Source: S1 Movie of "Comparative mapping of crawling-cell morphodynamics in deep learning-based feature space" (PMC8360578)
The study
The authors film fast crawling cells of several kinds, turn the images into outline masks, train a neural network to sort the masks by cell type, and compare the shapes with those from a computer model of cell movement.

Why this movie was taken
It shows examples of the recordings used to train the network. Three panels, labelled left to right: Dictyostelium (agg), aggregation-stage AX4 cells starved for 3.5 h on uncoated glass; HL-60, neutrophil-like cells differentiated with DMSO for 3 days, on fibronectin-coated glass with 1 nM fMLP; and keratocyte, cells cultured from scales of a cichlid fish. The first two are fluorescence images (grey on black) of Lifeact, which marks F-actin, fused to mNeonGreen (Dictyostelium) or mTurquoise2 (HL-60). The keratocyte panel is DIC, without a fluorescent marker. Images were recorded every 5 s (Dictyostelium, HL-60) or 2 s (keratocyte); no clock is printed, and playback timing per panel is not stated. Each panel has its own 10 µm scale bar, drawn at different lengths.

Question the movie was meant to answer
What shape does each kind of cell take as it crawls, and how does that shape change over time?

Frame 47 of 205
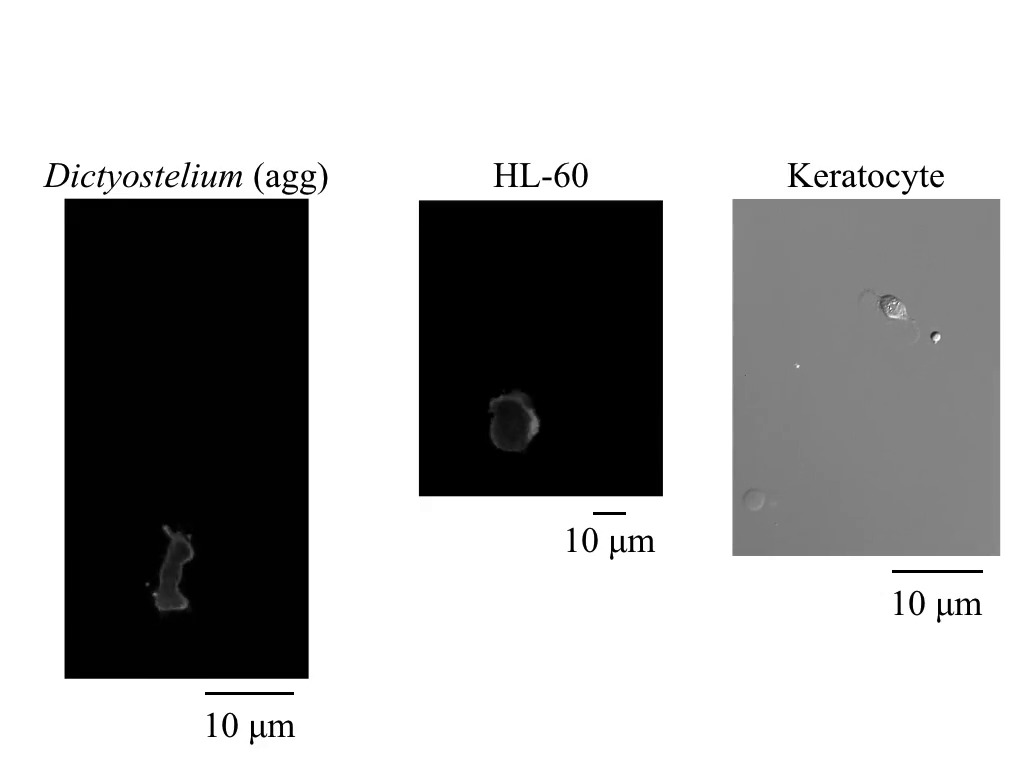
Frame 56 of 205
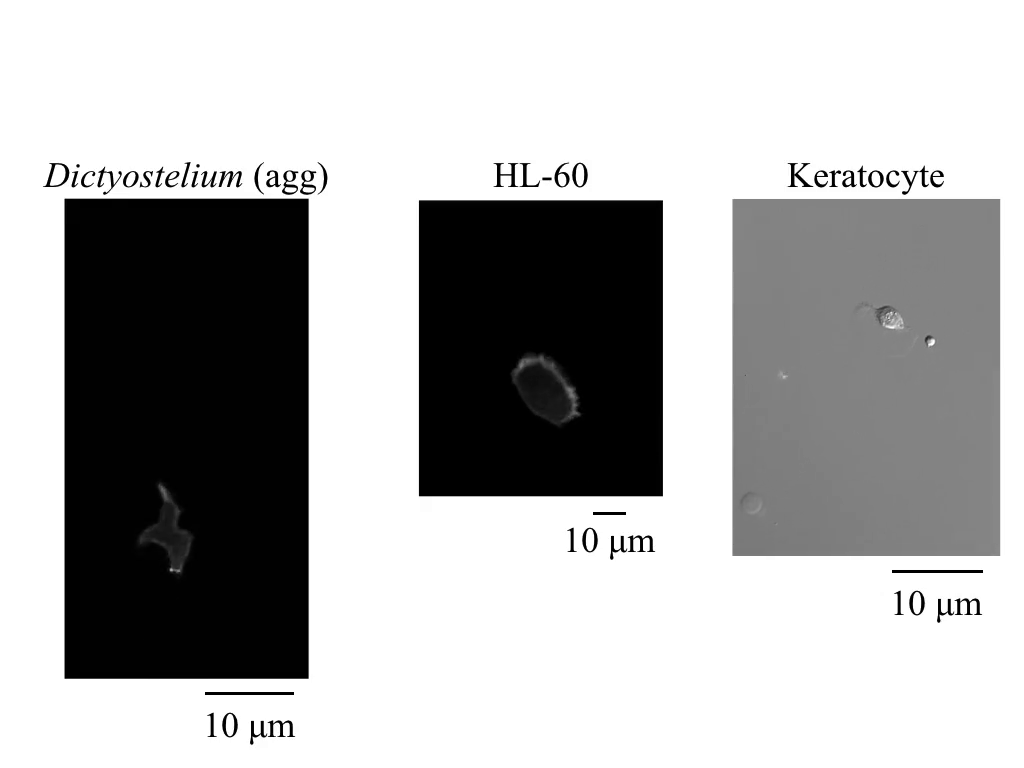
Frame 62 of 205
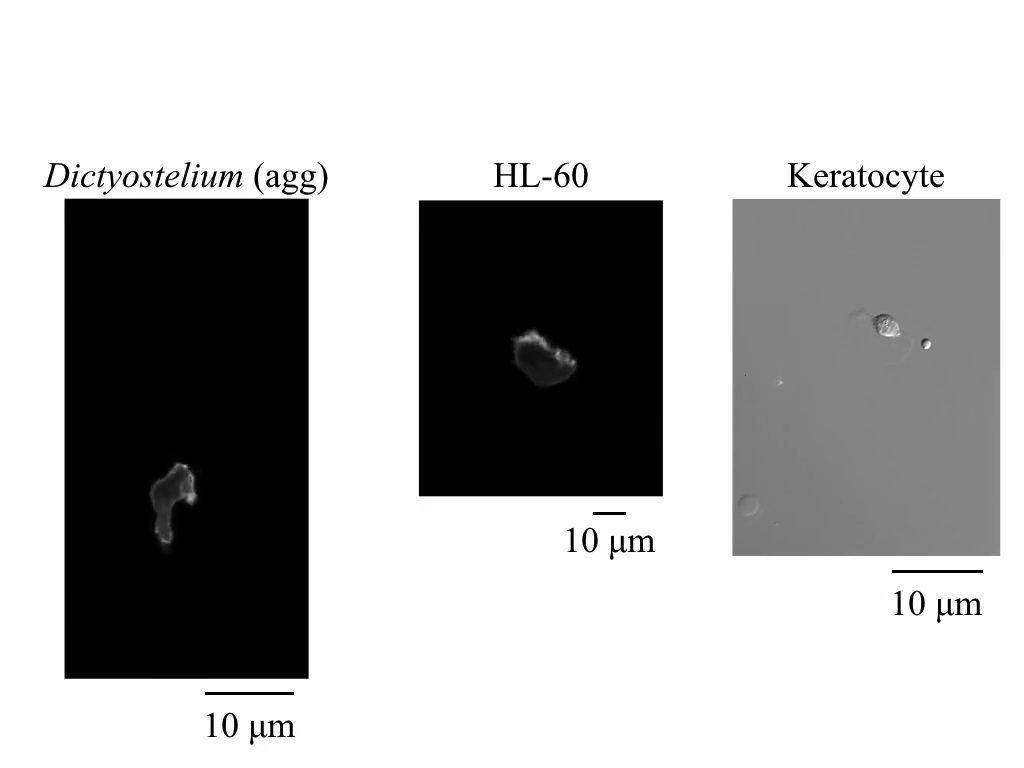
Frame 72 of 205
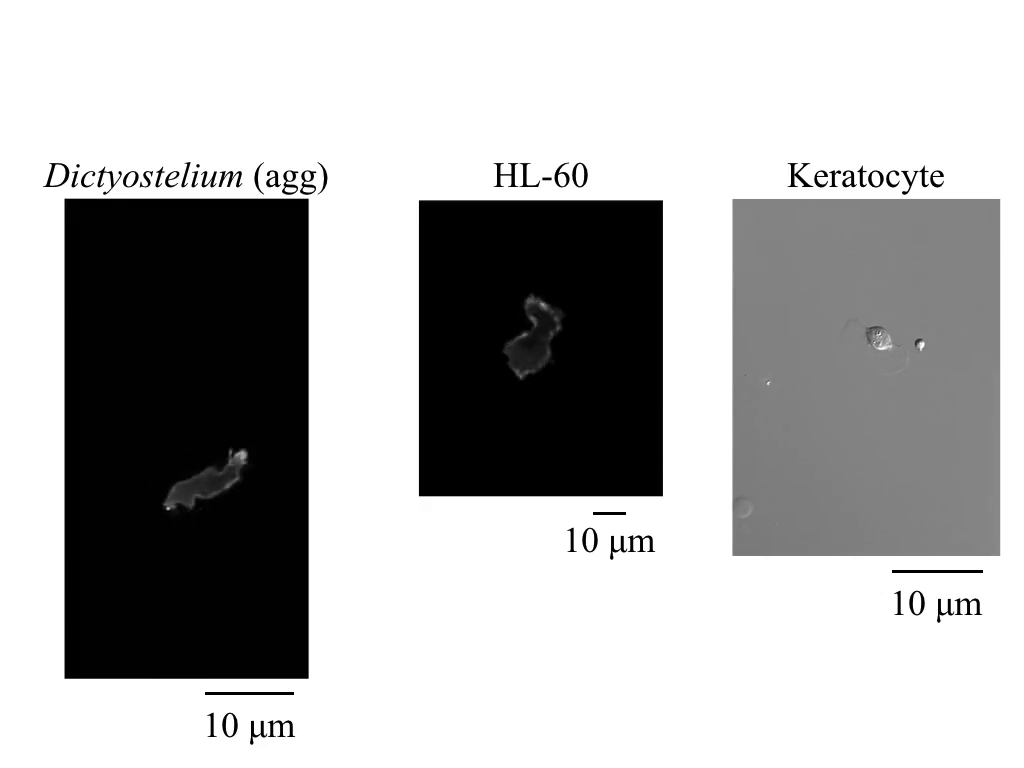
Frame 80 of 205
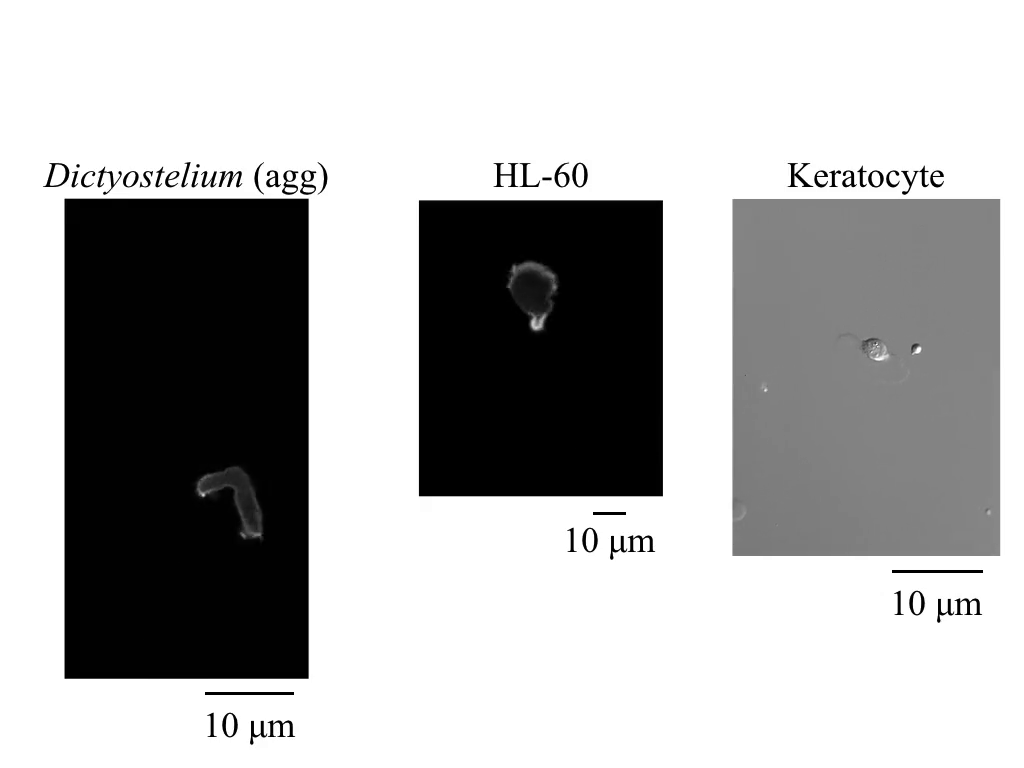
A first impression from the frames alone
Tail episodes are followed by loss of the front, twice in one cell. Seen: the cell draws out a narrow tail at about 24-29, and its front then breaks down and is rebuilt elsewhere by 47. A second tail (about 76-90) disappears abruptly between 90 and 91. The front then brightens briefly, dims, becomes lobed and turns (93-95), and collapses by 99 before reversal. A third tail (133-140) is still attached when the image is held, so its outcome is unknown. Known: in neutrophils, membrane tension and rear contraction feed back on front activity. Inference: a tethered rear may hold tension that keeps one front dominant, and its release may destabilise that front. Two episodes could be coincidence, or waning polarity could itself cause both events.

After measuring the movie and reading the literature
Front loss after tail retraction in one cell
In one filmed neutrophil-like cell, both clear tail retractions (2 of 2) were followed 15 and 40 seconds later by near-total loss of the actin-rich front, but in one of the two the front was already shrinking and turning before the tail went, so a causal link is untested.

No test of cause was possible here: no tail was cut and neither tension, myosin nor Rac was imaged. What can be counted is order, in two cells.

A neutrophil-like HL-60 cell crawls by building an actin-rich front and pulling in its rear. The first reader proposed that this cell loses its front after losing its tail. In S1 this order holds in 2 of 2 clear tail losses. The panel has 140 distinct frames, then is held. A first tail reaches 16 px at frame 25 and shortens to 5 px by 28; bright area stays near 330 px until 28, then drops to 63 px at 30, with lobes or blebs round the outline until a new front forms. A second, 28 px long, is gone between frames 90 and 91 with no visible remnant; bright area reaches 44 px at frame 100. These are the only two periods with onset below 100 px, about 15 and 40 s after tail loss.

Several measurements weaken a causal reading. In 1 of the 2 episodes the front was already changing: bright area peaked at 85 and front direction rotated from 66 to 120 degrees between 86 and 90, before the tail went, and the front partly recovered at 94-95 before collapse. Milder falls begin at 59 and 67 with no tail, and tail change does not predict front change over the S1 track. Shifting event times reproduces both pairings within 10 frames in 7% of shifts, for a pattern chosen afterwards.

S7, the one other usable recording, goes partly the other way. Of four tail shortenings, two occur when the front is too dim to score. Both scorable ones were followed by front dimming (863 to 61 px, and 897 to 255 px), with a positive correlation at one of three lags clearly and weaker at the others, but the cell kept its direction in 2 of 2.

I favour, at 42%, a shared cause such as spontaneous front turnover with contraction. Tail release as cause (27%) and coincidence (22%) stay open.

The nearest opened paper finds that in light-driven HL-60 reversals the rear changes before the old front declines; Rac feedback in HL-60 fronts and tension limiting neutrophil actin are also published. What is left as new is natural tail retraction as the earlier event, in one cell. The source text passages and Figs 1 and 4 I viewed do not relate tail loss to front loss; Figs 2, 3 and 5 were not opened.

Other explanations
1. Tail release causes front loss (first reader), about 27%. For: 2 of 2 tail losses in S1, lags about 15 and 40 s; 2 of 2 scorable shortenings in S7 followed by dimming; S7 correlation of tail change with later front change r=0.37, 0.25, 0.18 at lags 3, 6, 9 timepoints (shift p 0.00, 0.05, 0.08; three lags, about 50 shifts). Against: no such correlation in S1; front turning and decline precede release in episode 2, with a rebound at 94-95; no direction loss in S7. Neutrophil tension is reported to inhibit actin assembly, so release would be expected to widen the front or free extra fronts; the many lobes after frame 30 fit that only loosely. Test needed and not possible here: cutting tails, or blind scoring of many cells.
2. Coincidence, about 22%. For: shift test 7-10%, on a pattern chosen after viewing; no S1 track-wide correlation. Against: same order in both S1 events and some support in S7.
3. Contact with something unseen at the left, about 5%. For: both losses occur with the cell's left edge about 8-16 px from the panel edge, and an unlabelled object would be invisible. Against: a crop drawn round the track would give this anyway.
4. Focus loss or lifting from the glass, about 4%. For: area falls to 1795 px at 35 and total signal from 128k to 60k by 100. Against: outline and interior stay visible and the front rebuilds.

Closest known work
Nearest opened: PMC8595366 (opened, part read: end of introduction and first results): 78 light-driven HL-60 reversals in channels; weakly polarised, slower cells reverse more; the rear changes first and the old front's Cdc42 falls later. Same: a rear event precedes front loss in HL-60. Left as new: an unstimulated cell on an open surface, with natural tail retraction as the earlier event (2 events, 1 cell).
PMC4900667 (opened, keyword passages): membrane tension limits actin assembly and secondary fronts in neutrophils. Same: tension-front feedback. Differs: raised tension, no natural tail release.
PMC10553818 (opened, keyword passages): local Rac negative feedback in HL-60 fronts; some rear-stimulated cells depolarise. Same: front turnover without a tail. Differs: optogenetic.
PMC5863766 (opened, keyword passages): Dictyostelium rear retraction precedes front actin under repellent. Same: rear first. Differs: starts a front rather than ending it.
PMC5614560, PMC3808352, PMC12629209 (not opened, search results only): HL-60 protrusions and turning; RhoA in uropod retraction; hyperpolarisation at tail retraction.
PMC3308728 (Houk 2012) was not available: a lead only.

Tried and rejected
Clipping at the panel edge: suspected because my crop in a check began at y=230 and cut the cell; a wider crop and the edge test for frames 83-106 reject it. Duplicate frames: only after 140. Saturation: essentially none. First S7 tail measure used too small a disk and missed the visible tail; a larger disk finds it. One script failed on syntax. Tail-front correlation: none in S1, positive in S7. S10 not usable. My first draft said earlier S7 shortenings had no front loss and that the 71-79 dimming was independent of the tail; rereading a check, the dimming at 67-77 follows the shortening at 57-65, and the two earliest shortenings cannot be scored. This counts against my favoured reading, which I lowered from 50% to 42%. Smoothed centroid speed was not used for order: its 7-frame window smears events.

